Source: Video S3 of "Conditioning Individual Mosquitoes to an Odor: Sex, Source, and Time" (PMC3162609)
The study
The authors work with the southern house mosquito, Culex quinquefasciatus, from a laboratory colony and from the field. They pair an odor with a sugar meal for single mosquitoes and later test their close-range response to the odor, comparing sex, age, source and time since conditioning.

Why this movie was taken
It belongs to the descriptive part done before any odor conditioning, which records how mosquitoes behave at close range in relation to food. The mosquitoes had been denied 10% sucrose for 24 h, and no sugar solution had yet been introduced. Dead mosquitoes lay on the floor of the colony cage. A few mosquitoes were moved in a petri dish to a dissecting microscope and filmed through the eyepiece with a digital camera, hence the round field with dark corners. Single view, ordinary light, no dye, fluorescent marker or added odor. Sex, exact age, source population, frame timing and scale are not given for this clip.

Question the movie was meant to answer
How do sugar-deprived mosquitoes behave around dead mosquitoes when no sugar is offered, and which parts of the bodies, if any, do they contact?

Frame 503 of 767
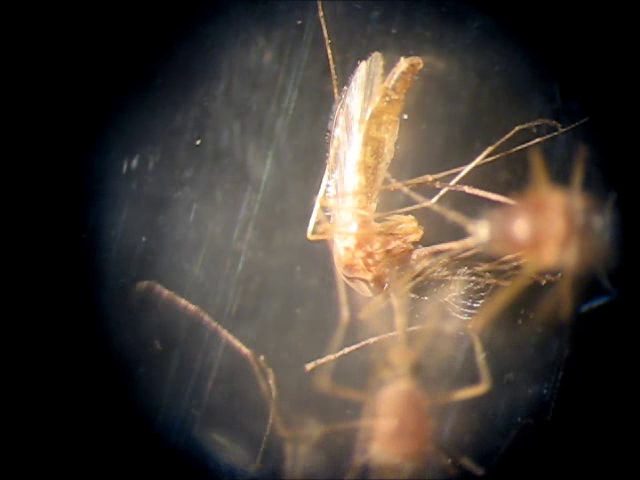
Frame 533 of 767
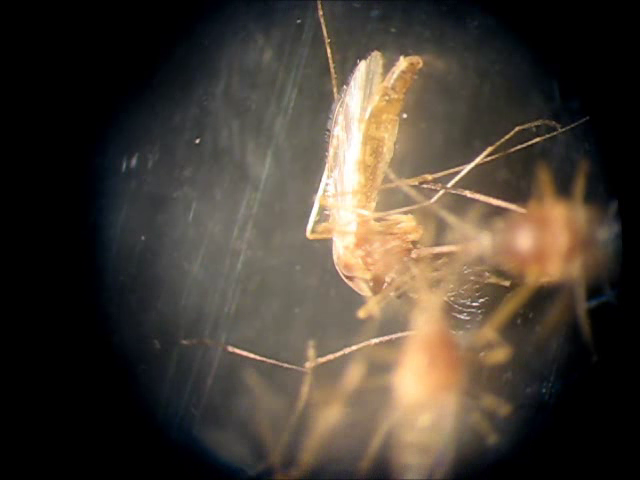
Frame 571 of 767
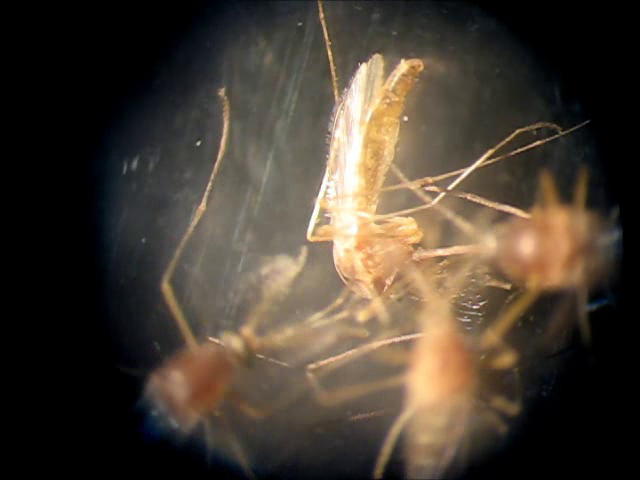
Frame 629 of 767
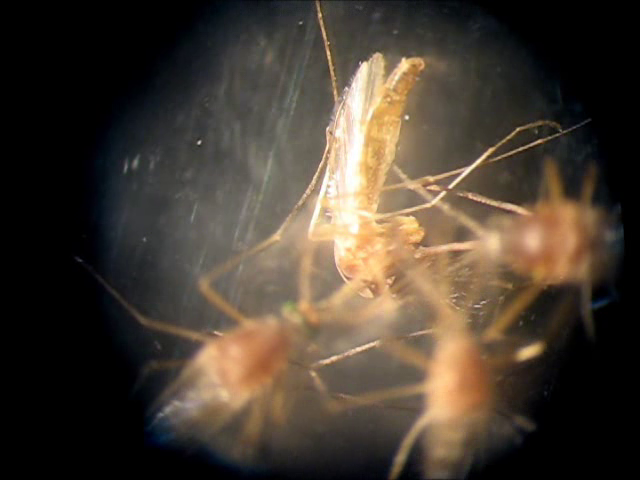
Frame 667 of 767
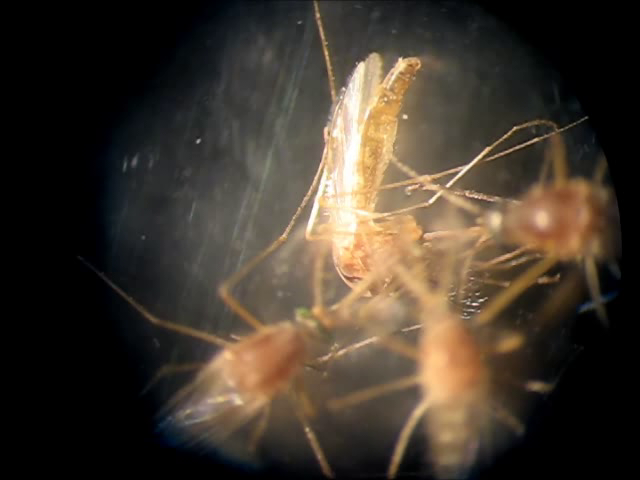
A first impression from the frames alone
One visitor holds its proboscis tip on one spot of a dead mosquito's thorax, with no sugar offered. Seen: the proboscis comes into focus and ends at the lower front edge of the carcass's thorax. Tip and thorax edge are sharp together and keep nearly the same relative position in the sampled frames, while two males move around the insect. By 645-667 the tip is no longer clearly held there. Known: labellar taste hairs in mosquitoes generally trigger probing or drinking on sugar or water. Inference: a dry, unrewarding surface should be abandoned after brief sampling, so such a long hold suggests a local cue (moisture, residue on cuticle, hemolymph at soft coxal or neck membrane) or a real attempt to feed. No stylet entry, fluid movement or abdominal swelling is visible. This is the strongest evidence in the clip for mouthpart contact with a dead conspecific.

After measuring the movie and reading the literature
Starved mosquito keeps probing a dead mosquito's thorax
In one clip, one sugar-starved mosquito keeps its mouthparts at one place on a dead mosquito's front thorax, with a brief withdrawal; the authors already describe such probing, and the video cannot show whether anything was touched for a reason or drunk.

One visitor, on one carcass, in one movie, keeps its proboscis at one place on a dead conspecific. Touch, cause and drinking are untested: no side view, dye, gut check or inert dummy exists here. The authors already describe the behaviour.

What is there. The visitor on the right brings its proboscis to the lower front thorax of the carcass, beside the front leg bases. Its outer half is sharp together with the carcass edge, while the part near the head is blurred. After drift correction, the apparent tip lies at median x 416.5 (IQR 414-423) in frames 503-609. This measure is coarse, and the shaft drops about 4 px within the hold. By eye, the tip pulls back with a clear gap at 617-621, returns at 625-635 and leaves from about 637, so it is not held to 629 without a break. An earlier start looks possible by eye but the tip measure does not support it. Two plumed males are beside it, also with mouthparts over the carcass but out of focus. The right visitor shows no plumes, but its head is out of focus, so its sex is inferred.

What it means. The best reading is the probing part of the authors' probing-walking response, perhaps held by a local cue. Withdrawal and return fit this. Standing still with the proboscis only overlapping the carcass is a live rival, since the thorax barely moves. The first reader's argument, that a dry surface would be dropped quickly, has no control. At an assumed 25-30 frames per second the hold lasts about 4 s, against sugar meals of about 100 s in females. No stylet entry, fluid or swelling is visible.

A side finding. The shaft bobs by less than a pixel every 6 frames. Only 1 of 5 short windows is significant, the period is exactly three kept frames, and some controls failed, so compression or aliasing may produce it. I do not claim pumping.

Other movies. S1, S2 and S4 show sugar smear, wick and flower, without corpse probing in the sampled frames and at too low a scale for tips; repetition cannot be tested.

Print. The caption of this movie says that the mosquitoes appear to probe antennal bases and the anterior spiracle, which may give access to remaining body fluids. Text and Methods say it occurred before sugar was introduced. Feeding on insect haemolymph is shown for Anopheles on living caterpillars (PMC4220911). Only the timing of this single contact is left.

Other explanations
Actual ingestion of body fluid: about 10%. For: site near soft membranes. Against: no stylet entry, fluid or swelling can be seen; short against a sugar meal if 25-30 frames/s.
Resting or crowded standing with the proboscis merely overlapping the carcass in projection: about 12%. For: the thorax barely moves in 527-609 (residual SD 0.75 px in x, 0.37 px in y) and there is a single view. Against: common focus at the tip; withdrawal and return to the same place.
The structure is a leg and not the proboscis: about 3%. Against: it runs into the head knob and is separate from the sharp scaly foreleg above it.

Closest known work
Nearest: PMC3162609 itself (passages read): same clip, same behaviour, same suggested reason. Left as new: only the timing of one contact by one animal.
PMC4220911 (passages read): female Anopheles stephensi land on, probe and engorge on caterpillar haemolymph, and cite older reports of mosquitoes attacking small dipterans, cicadas and caterpillars. Same: mouthparts on insect cuticle. Differs: living caterpillars, preferred to dead ones; another species; ingestion shown.
PMC4726748 (search abstract and passages): male Culex quinquefasciatus feed on blood from cotton and, less, through a thin layer. Same species, a non-sugar fluid; no corpses in the passages read.
PMC8303820 (search abstract only): necrophagy in larvae of Aedes albopictus.

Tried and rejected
Dish and carcass drift as the cause of apparent stability: small and corrected. Repeated or spliced frames: none before the final fade. Tracking of the carcass's lower thorax and of the left scratches failed under visitors and was not used. A start at 455-483, first read by eye, is not backed by the tip measure and was withdrawn. Whole-image sharpness shows no 6-frame pattern during the hold, so global flicker does not explain the bob; local compression stays open. Pumping is not claimed.

